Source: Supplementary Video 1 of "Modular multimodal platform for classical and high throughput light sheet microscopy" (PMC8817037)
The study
The authors build a modular light-sheet microscope that can be switched between three imaging modes, and test it on zebrafish embryos and larvae, mouse embryos and 3D cell cultures.

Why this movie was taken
It is an example of the "Classic" mode, used for long recordings of development. A live zebrafish embryo of the dclk:GFP transgenic line, in which GFP labels microtubules, is filmed during epiboly. The signal is shown in grey. The four panels are maximum intensity projections of the same embryo: left column lit from the left side, right column lit from the right side; top row detected from the front, bottom row from the back. The text describes lighting the two sides in turn while front and back are recorded together on one camera chip, with 10x, 0.3 NA objectives. The printed clock runs from 00:00 to 06:40, apparently hours:minutes, over 51 frames (so about 8 min apart). Scale bar 100 µm.

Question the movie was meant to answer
How do the embryo and its microtubule signal change over this period, and what does each combination of illumination and detection side show?

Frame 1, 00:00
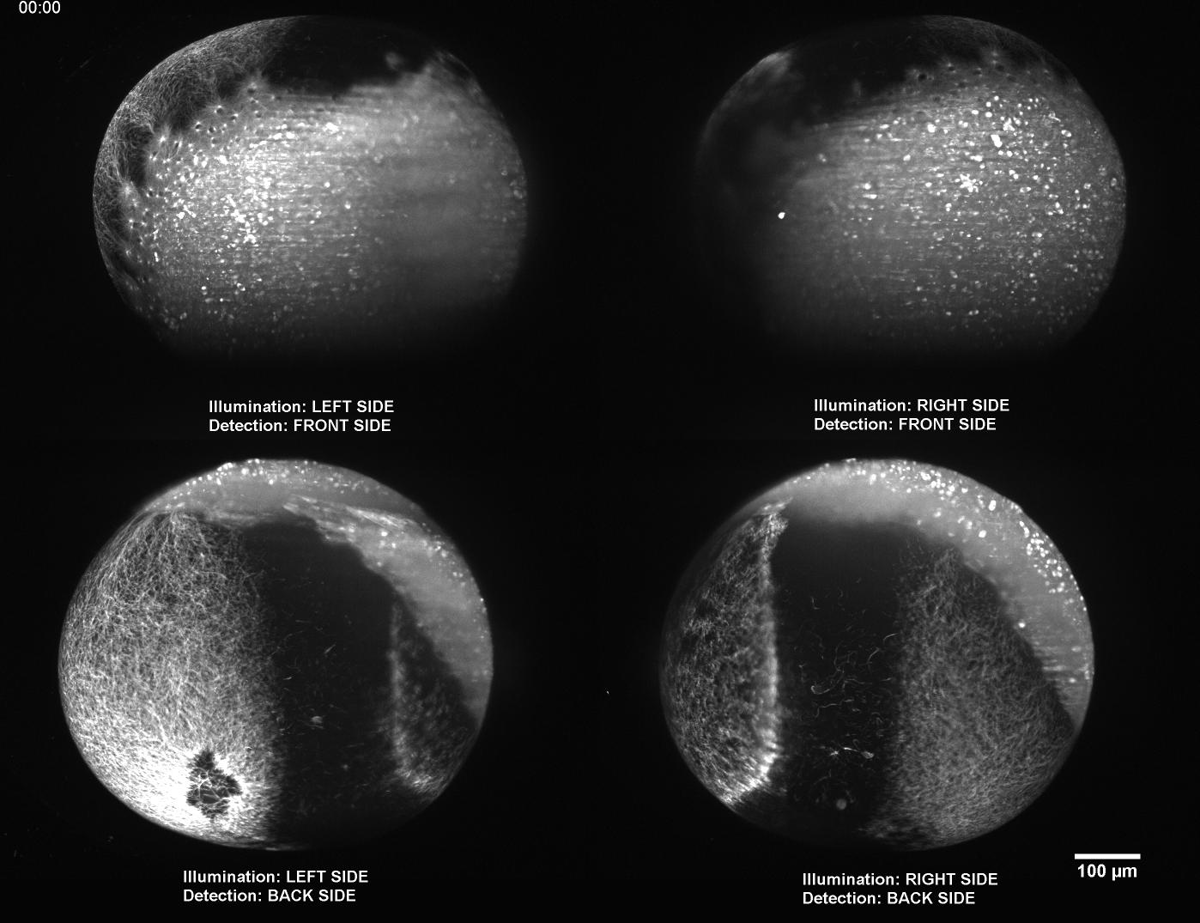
The zebrafish embryo is in epiboly, when a cap of blastoderm cells spreads over one large yolk cell until it encloses it. Under the blastoderm edge lies the yolk syncytial layer, a shared cytoplasm with many nuclei. From it, microtubules extend through the thin cytoplasm around the yolk toward the vegetal pole. Earlier work shows that disrupting them slows epiboly, while an actomyosin band at the margin helps pull the sheet down. The movie can follow the advancing blastoderm and the fate of this array, though it tests no perturbation.

The blastoderm now covers most of the front and wraps over one edge of the back, where much of the yolk is still bare, so epiboly is well short of closure. Dclk-GFP outlines a dense filament mesh over the yolk. On the front, dark round spots in the fringe ahead of the dense cells are flanked by bright points, and filaments fan from the leading ones toward the mesh. These are probably yolk syncytial nuclei with their centrosomes, which are known to nucleate this array (PMC8904445). The brightest mesh surrounds a ragged gap crossed by a few thick bundles. Thinning or damage could explain it; bundles with bare patches are also known when yolk microtubules are over-stabilised (PMC8904445), and Dclk binds microtubules. Bright rounded blastoderm cells may be dividing or expressing more reporter.

The dark central yolk is not microtubule-free: each light direction reveals mesh the other misses, probably because yolk bends and blocks light.

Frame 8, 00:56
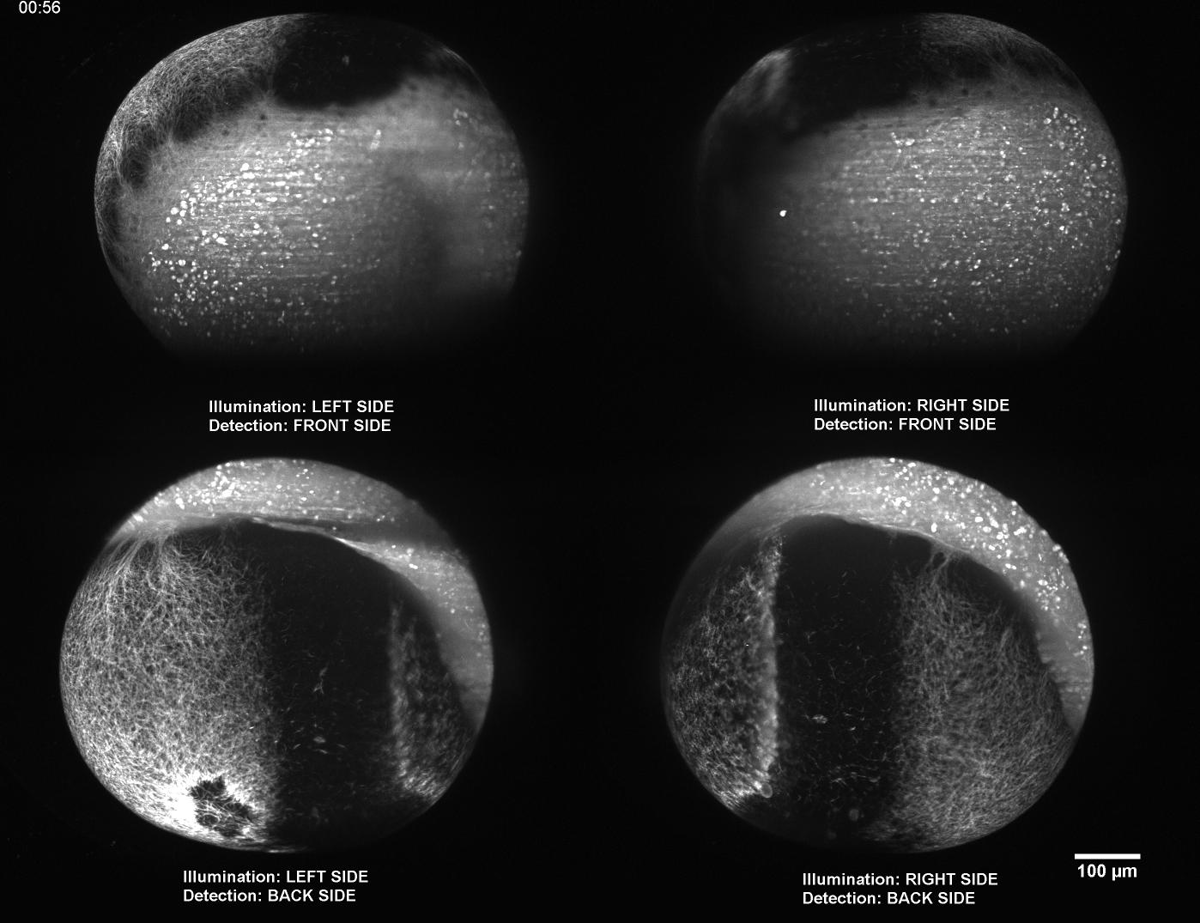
The yolk surface and the blastoderm move together, so the blastoderm gains little on the yolk. Yolk mesh on the back slides roughly 40-60 µm toward the bare yolk's far edge, at least as far round the sphere as the margin does, while the front margin recedes slightly. Front and back views are vertically inverted relative to each other, so slow whole-embryo roll explains these shifts best. Epiboly is known to pause near the halfway point while the germ ring forms; this may be that pause.

The syncytial layer changes meanwhile. Most bright points beside the dark nuclear spots fade by about 00:24-00:32, and few spots remain by 00:56. Near half epiboly the blastoderm is known to cover most of these nuclei (PMC8904445), and their centrosomal arrays may also be reorganising.

Dclk-GFP filaments beside the margin gather into thick tracts that fan toward bare yolk, distinct by about 00:32 and seen under both light directions, while the mesh beyond becomes coarser and more open. Existing filaments have probably bundled, or new ones have grown along shared tracks. The ragged gap persists.

On the back, the frayed margin draws into a smooth, taut edge, as expected if tension rises along it, though actomyosin is unlabelled. Bright cells leave a wider sparse zone behind the front margin and more appear on the back, as roll would also produce.

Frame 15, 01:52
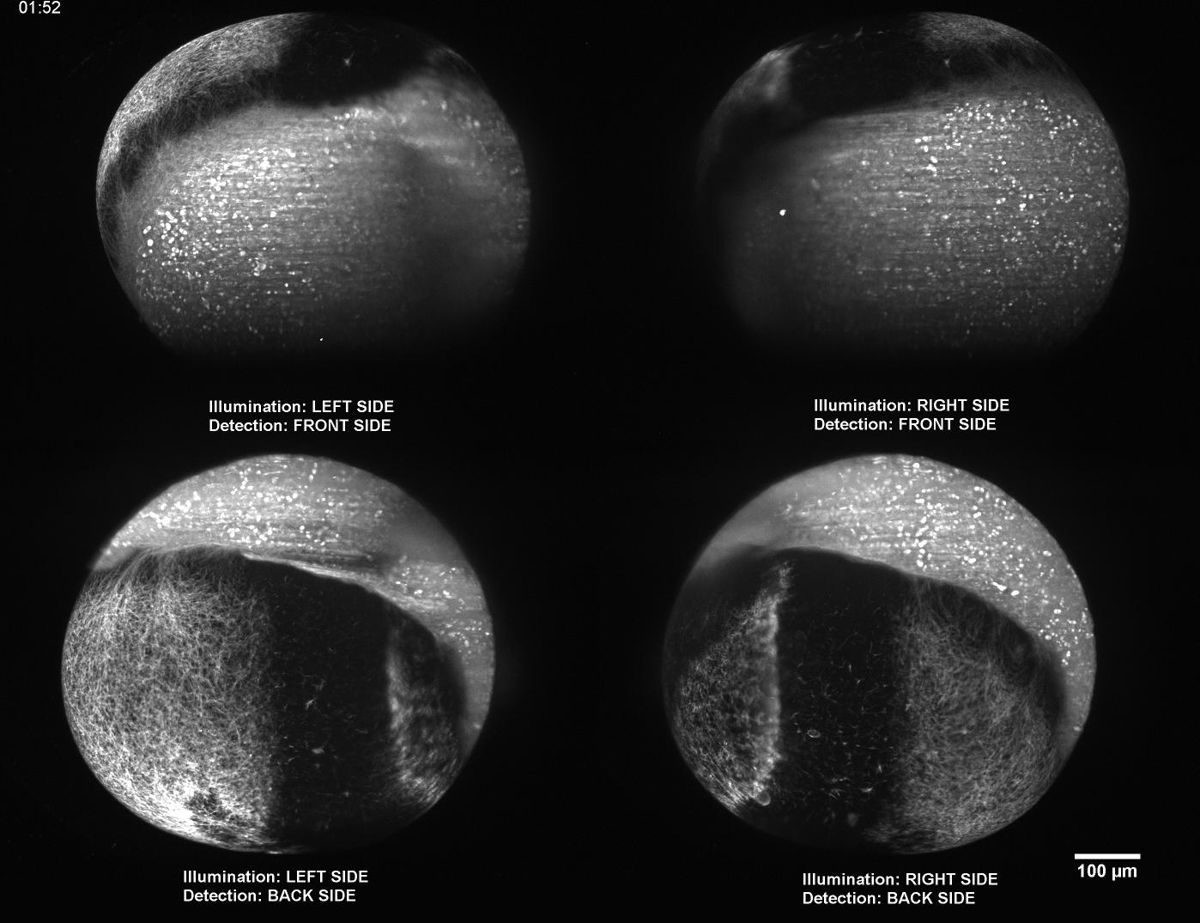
The blastoderm has resumed its spread on the back, so the stall was temporary. Its margin advances gradually, by about 60 µm in projection along the middle and 35-45 µm on the left flank, while the front margin barely moves. The yolk mesh ahead shifts the same way by about 20-30 µm, so part of this gain is still carried by embryo roll; the remainder, clearest along the middle, is real progress over the yolk.

Ahead of the margin, the yolk microtubules reorganise. The thick Dclk-GFP tracts loosen where they join the margin, and a filament-poor belt separates blastoderm from mesh on the back's right flank, with a narrower one starting on the left. On the front, scalloped dark patches merge into a similar strip. Local depolymerisation, contraction of the yolk syncytial layer or vegetal movement of the mesh off the margin could produce this belt. In this reporter line, yolk microtubules are known to gather into bundles at the margin and then migrate vegetally as separate domains (PMC8904445), which would fit.

Filaments progressively fill the gap from its edges and across its interior while it drifts about 20 µm toward the limb. This weakens permanent damage as an explanation and suggests microtubule regrowth or inward spread of neighbouring mesh.

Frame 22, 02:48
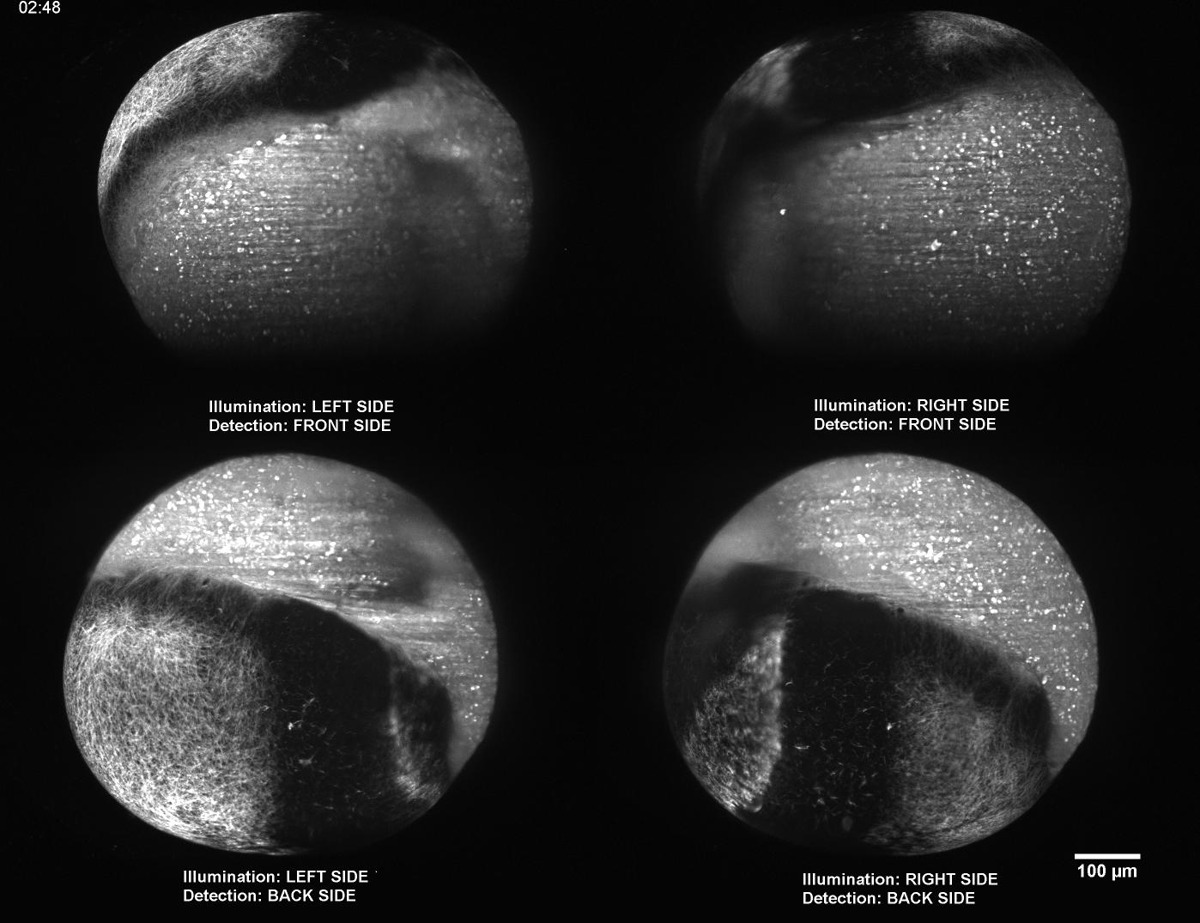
The blastoderm keeps spreading as the dense yolk mesh draws away ahead of it. On the back its margin gains roughly 45-50 µm in projection along the middle. The mesh slides about 25-30 µm in the same direction and also turns sideways, and the front margin slips slightly the other way, so embryo roll carries more than half of that gain.

The filament-poor belt now reaches the back's left flank where tracts had met the margin, widening steadily from about 02:08 to about 50-70 µm. Fine Dclk-GFP filaments still cross it, roughly perpendicular to the margin, so the belt is thinned, not emptied. Beyond it the mesh has a bright, dense edge whose filaments curve into swirls. On the front a dark line starts to divide the mesh into two lobes. Such compartments, with parallel arrays from the syncytial nuclei beside them, are known in this reporter line, where mesh domains form at the margin and migrate vegetally before becoming asters (PMC8904445). Vegetal displacement would therefore explain the belt at least as well as local disassembly; the label cannot decide.

Dark round spots reappear beside the advancing back margin and are probably yolk syncytial nuclei, which are known to re-emerge ahead of the blastoderm after half epiboly.

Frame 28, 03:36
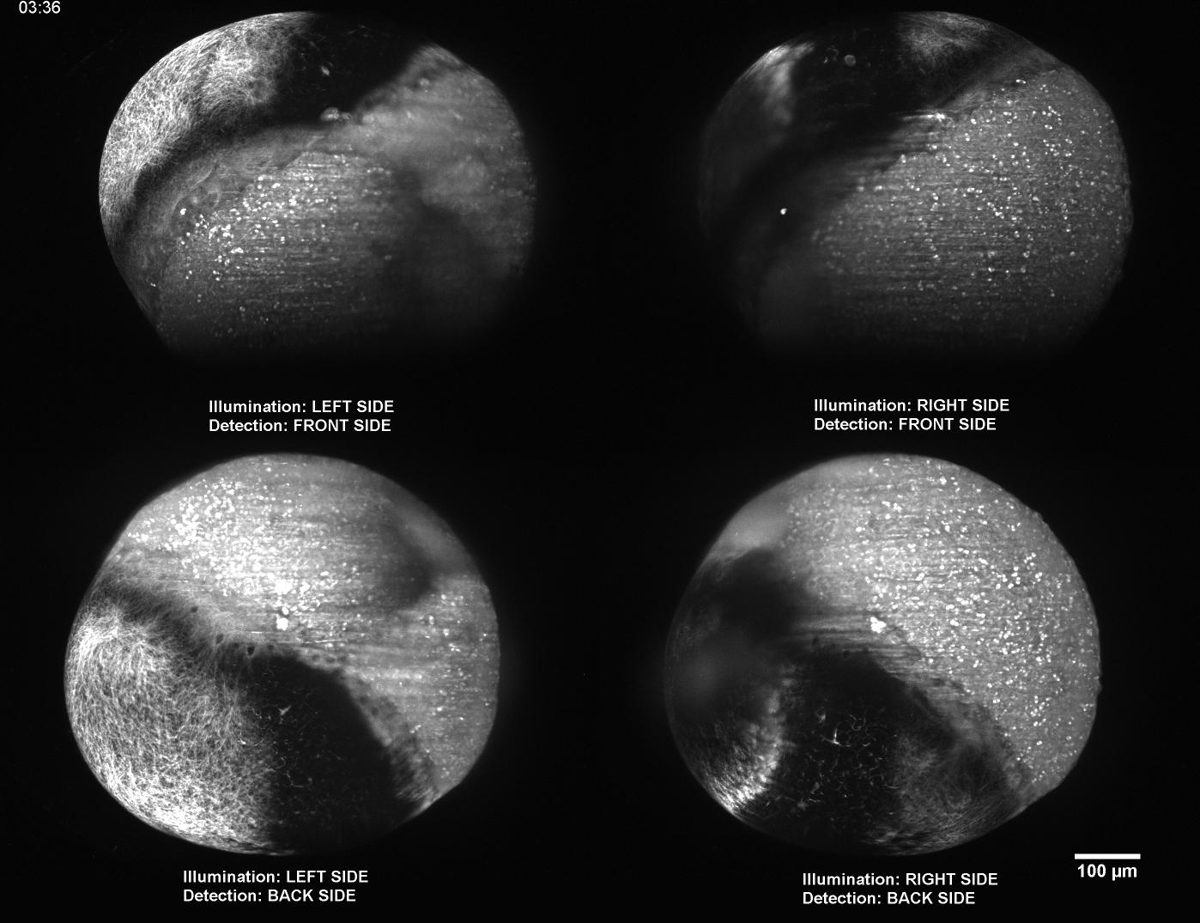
The embryo is rolling about a tilted axis, and this explains most of the uneven shift of its margin. On the back the yolk mesh itself slides sideways by about 50-75 µm and turns, while on the front the mesh moves about 30-50 µm away from the bare-yolk limb. The back margin shifts roughly 70-80 µm in projection along the middle and more on the right flank, but the moving mesh accounts for most of the middle gain. The far-side patch of mesh on that flank is overrun or carried out of view from about 03:12. On the front the left side of the margin draws back as its right side advances, as roll predicts. Some real spreading remains likely, since the belt narrows along the middle; the left-flank belt persists.

The taut back edge becomes a diffuse grey fringe dotted with dark round spots, from which fine filaments run into the mesh, and a similar zone separates bright cells from the front-left belt. This probably exposes yolk syncytial layer ahead of the denser blastoderm, with nuclei excluding Dclk-GFP; known differences between deep-cell and enveloping-layer advance could contribute.

A bright cell cluster gathers just behind the back margin late in the interval. It could be locally converging cells, but their identity cannot be assigned.

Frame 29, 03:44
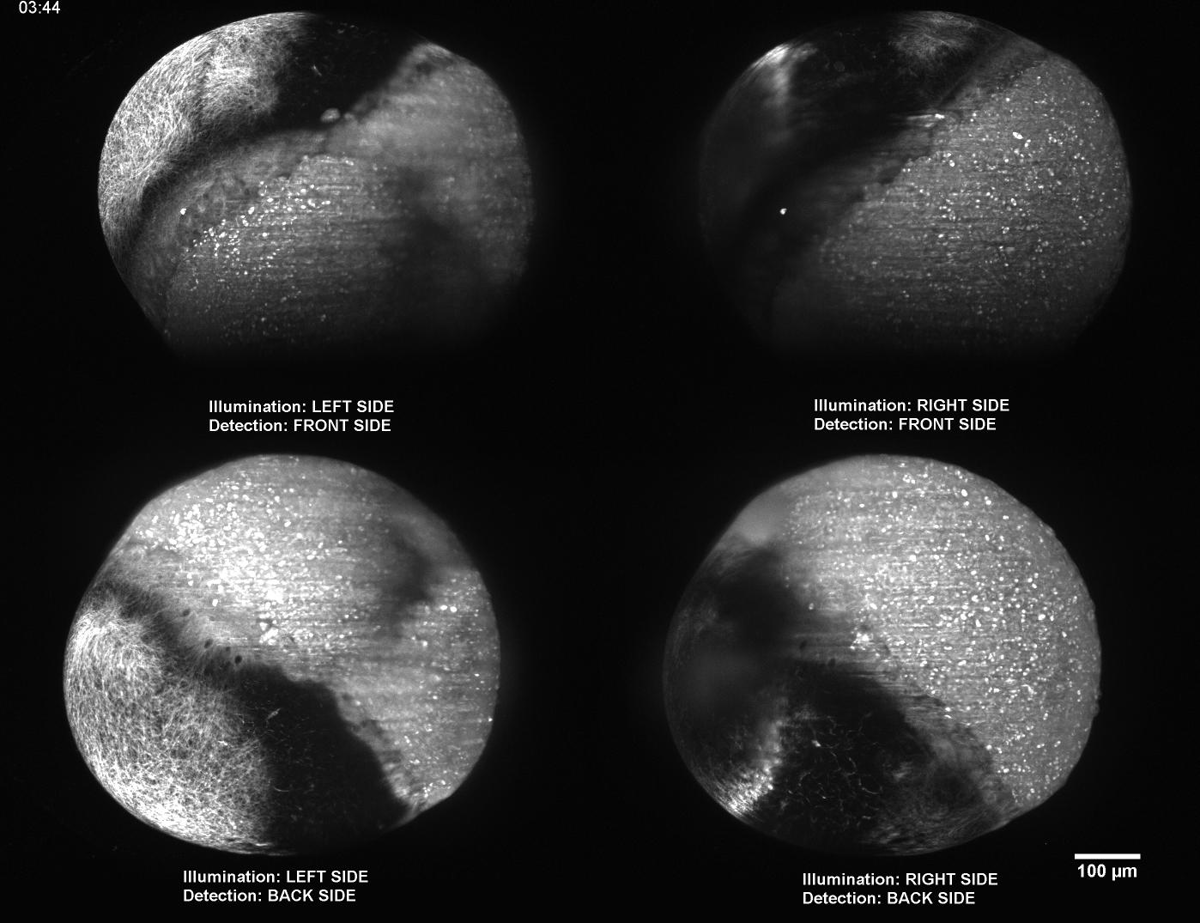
The back blastoderm margin, its underlying layer and the nearby yolk surface shift together, so little of this step can be credited to spreading over the yolk. The dark round spots, probably yolk syncytial nuclei, move about 15-20 µm toward the bare yolk. An isolated Dclk-GFP filament cluster ahead of them shifts a similar distance in the same direction, and the dense mesh beyond slides sideways by about 10-20 µm. The front mesh moves about 10 µm away from the bare-yolk limb, so whole-embryo roll fits better than a local flow of the yolk surface. One bright speck in the front view, seen under both light directions, stays put while tissue moves past it, so it probably lies outside the embryo and says nothing against roll.

The left-flank belt still separates the margin from dense yolk mesh and is crossed by fine microtubules, so the array persists there.

The bright cell cluster behind the margin travels with it but loosens and dims within one frame, which does not support lasting local convergence. On the front, bright cells now stop at a sharper edge, leaving a wider fringe with several rounded outlines, probably exposed syncytial layer.

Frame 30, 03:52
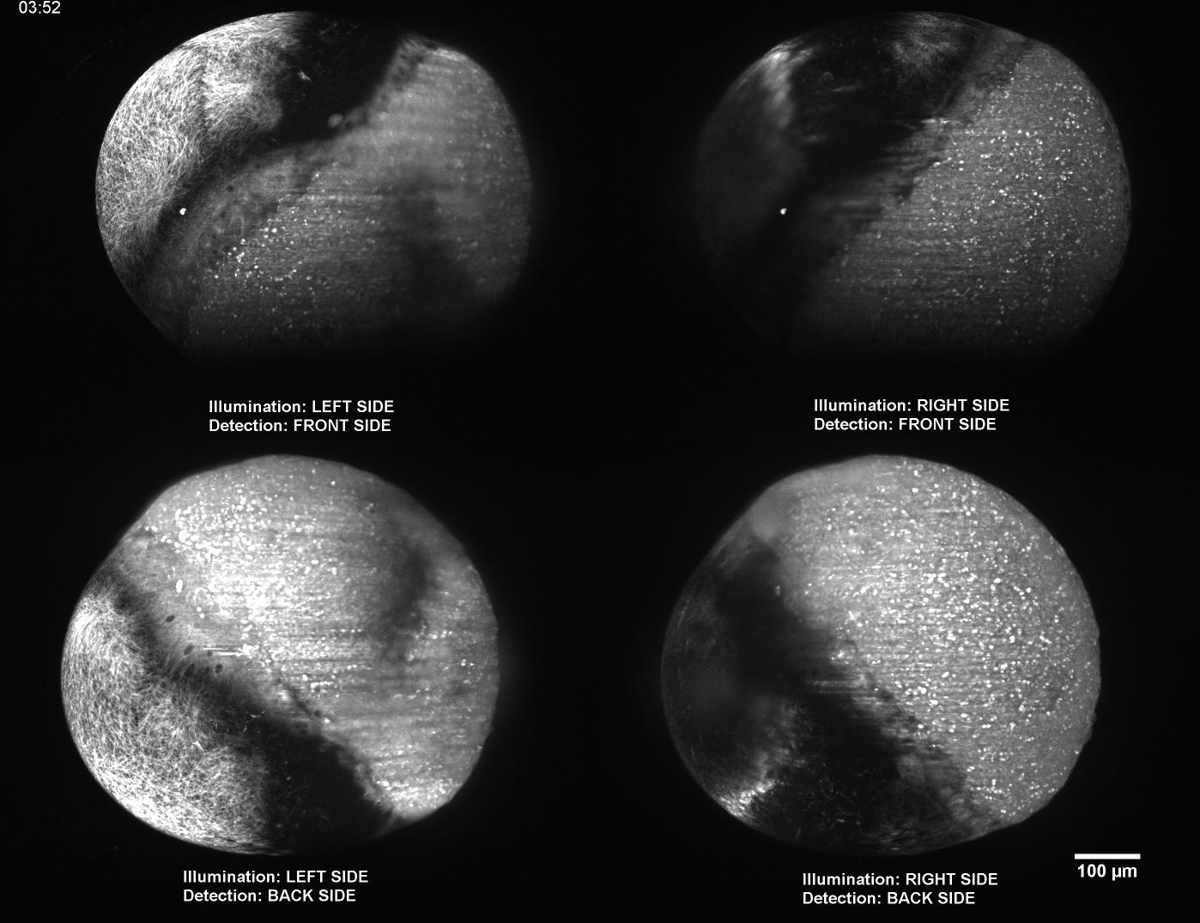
The embryo is probably rolling faster while its blastoderm also makes real local progress over the yolk. On the back, the dark yolk syncytial spots and the isolated Dclk-GFP filament cluster ahead of them travel together again, now by about 30 µm, while the lower-left front margin and its fringe draw back and the front mesh moves about 20 µm the same way. These opposite shifts favour whole-embryo roll over a local yolk flow. The bright front spot still stays put as this tissue slides past it.

Roll does not explain everything. The concave bay in the back margin fills and straightens, and the gap between margin and filament cluster roughly halves to about 35 µm. Tension along the margin could straighten it, though actomyosin remains unlabelled. A dark crease just behind the new edge may separate denser deep cells from a thinner leading layer.

The back mesh and its sparse belt persist, but the mesh is dividing into compartments. Notches and filament swirls now separate rounded lobes along its edge, as the dark line on the front already did. Mesh compartments of this kind are known in this Dclk reporter line (PMC8904445); no clear disassembly is seen in this step.

